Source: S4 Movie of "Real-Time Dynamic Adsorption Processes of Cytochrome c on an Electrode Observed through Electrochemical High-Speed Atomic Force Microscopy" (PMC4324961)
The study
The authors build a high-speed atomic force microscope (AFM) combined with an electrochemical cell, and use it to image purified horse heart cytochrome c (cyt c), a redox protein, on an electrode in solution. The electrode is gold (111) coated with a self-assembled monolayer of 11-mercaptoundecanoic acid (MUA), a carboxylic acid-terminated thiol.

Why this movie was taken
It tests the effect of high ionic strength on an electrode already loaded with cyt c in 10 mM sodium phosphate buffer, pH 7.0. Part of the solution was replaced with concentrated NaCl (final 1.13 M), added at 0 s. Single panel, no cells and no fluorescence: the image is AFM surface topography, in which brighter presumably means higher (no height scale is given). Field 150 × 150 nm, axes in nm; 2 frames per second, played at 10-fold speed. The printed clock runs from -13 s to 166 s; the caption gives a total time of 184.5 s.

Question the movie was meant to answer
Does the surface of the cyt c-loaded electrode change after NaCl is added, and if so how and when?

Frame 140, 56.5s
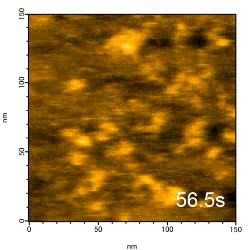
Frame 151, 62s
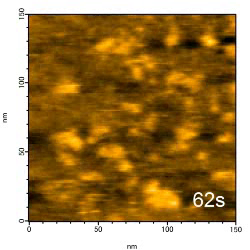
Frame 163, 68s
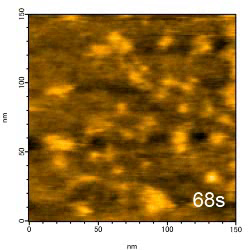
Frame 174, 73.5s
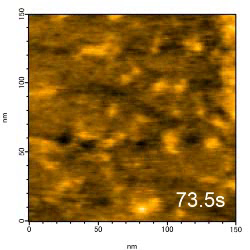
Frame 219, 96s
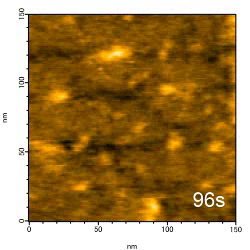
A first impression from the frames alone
A taller, nearly continuous ground enters with drift where the tip had probably not been scanning, so it may be salt-exposed protein that was spared. Seen: islands drift left from about 62 to 79 s, and a bright band with a steep, roughly upright boundary enters at the right edge. It is broadest near 79 s, looks more broken at 84 s, and leaves again as the drift reverses (94-99.5 s). By eye, its boundary stays at about the same distance from the compact island, so it is fixed relief. At 27-56 s that island lay only about 30 nm from the field edge, so the boundary falls just outside the area scanned then. Inference: if the band is intact cytochrome c, the repeatedly scanned area has lost protein that an unscanned neighbour kept, and the tip helped salt strip the layer. The main rival is a gold terrace step or a thicker monolayer patch. This affects how far the whole movie can be read as desorption by salt.

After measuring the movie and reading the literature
Bright band at image edge, probably fixed relief
When the view drifts sideways, one taller strip of electrode comes into sight, but ground just below it that was equally unscanned falls within the range of the scanned area, so the strip (whose material the movie cannot identify) is poor evidence for protein spared because the tip had not touched it.

What would settle this is missing: no zoomed-out image after salt, no tip-force control, no view of this site before loading, no height scale. The comparison below is one band at one site in one movie.

The raised strip is real. After salt the view drifts about 24 nm from its place at 50 s, and a bright band enters at the right edge, broadest at 76-79 s and nearly gone by 98 s. In 57 frames its edge tracks the drift at surface position 156.5 +/- 1.1 nm, so it belongs to the surface.

The reader inferred cytochrome c the tip had not yet disturbed. Part of the premise holds: in recorded frames the window probably did not reach this ground until about 63 s, and the edge lies only about 2-6 nm beyond the earlier limit.

The movie has its own control, and it mostly points the other way. Drift exposed a strip along the whole right side, but only its upper part is raised. In 11 of 11 newly exposing frames from 70.5 to 78.5 s the upper strip read 47-75 levels and the lower 7-23. Against 130 same-sized patches of scanned ground, both band patches outrank all 130, while the unscanned lower patch ranks 16th in level and 12th in bright fraction. It is thus within the scanned range, though toward its high end, so slight sparing cannot be ruled out. A scan-window boundary should also run the full height.

Persistence is less clear. The edge read 157.05 nm at 76-80 s and 157.25 nm at 110-119 s, but levels in its inner margin fell. Levelling, a contrast change and registration error could account for this; some loss is not excluded.

Scaled by the paper's roughness plot, the band is about 1.0-1.6 nm high, too tall for one 0.24 nm gold step. Bunched steps, a grain edge or a protein patch would fit. I put substrate relief at about 50%, by analogy with fixed relief in Fig 1A and S2, and a salt-resistant protein patch at about 30%. The material is not identified.

The paper shows the band, unremarked, in the 83 s panel of Fig 4A. The hump near 90 s in Fig 4B coincides with its greatest exposure; cutting the band out lowers SD from 33.0 to 30.1, against 28.3 before. The later fall in roughness does not depend on it. Scanning tips can detach bound protein elsewhere (PMC7496922), but this strip is poor evidence for that here.

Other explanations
(1) Residual or aggregated cyt c patch that resists salt for local reasons: about 30%. For: height of protein order, lumpy top, islands survive inside the scanned area, and the inner margin fell somewhat. Against: the band interior persisted through 97 s, after much of the scanned layer had changed.

(2) Protein spared because it was not scanned (reader): about 10%. For: the edge lies within about 2-6 nm of the earlier window's furthest reach; the margin fell after exposure; and newly exposed lower ground is somewhat above typical scanned ground (bright fraction 0.35 against a median of 0.11; ranks 12 of 130 in fraction and 16 of 130 in level). Slight sparing there cannot be excluded. Against: that lower patch lies inside the range of scanned ground, while both band patches exceed 130 of 130 scanned patches. On first exposure the upper strip beat the lower in 11 of 11 newly exposing frames from 70.5 to 78.5 s (47-75 against 7-23 levels), and in 7 of 7 maximum-exposure frames (54-75 against 7-28). A scan-window edge should run the full height.

(3) Thicker or multilayer thiol patch: about 8%; untested.

(4) Pure imaging artefact: about 2%. It follows drift, so it is not scan turnaround; levelling explains extra darkness beside it in the same rows.

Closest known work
PMC4324961 (source, opened): shows the band in Fig 4A, unremarked; no zoom-out or tip-force control.

PMC7496922 (nearest for the reader's idea; opened, passages only): HS-AFM scanning dissociates streptavidin from biotin on DNA origami even under gentle conditions. Same: the tip removes bound protein. Differs: another system, with a designed assay.

PMC11909351 (opened, passages): partial desorption of cyt c from a sulfonate SAM on gold leaves islands 0.7-3.3 nm high, assigned to ice-like water plus protein. Differs: rinsed, dried and imaged in air.

PMC3896263 and PMC10714468 (search hits, not opened): thiol monolayers on gold; background.

Left as new: only the unremarked band and its share of the roughness hump, a caveat on one movie and no biological finding.

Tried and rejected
Erosion under scanning: inner-margin levels fall, but the edge moves only about 1 nm and not monotonically; undecided, not claimed.

Locating S4 on S1 to see the site before loading: no credible match.

Band as the cause of the final roughness fall: rejected. SD falls from about 28 to 24 near 95-100 s even without the band, and coarse and fine variation both fall, so an imaging or contrast change may add to any desorption.

Earlier wording that the lower ground is "as bare as" scanned ground: withdrawn after; it is inside the range but toward its upper end.

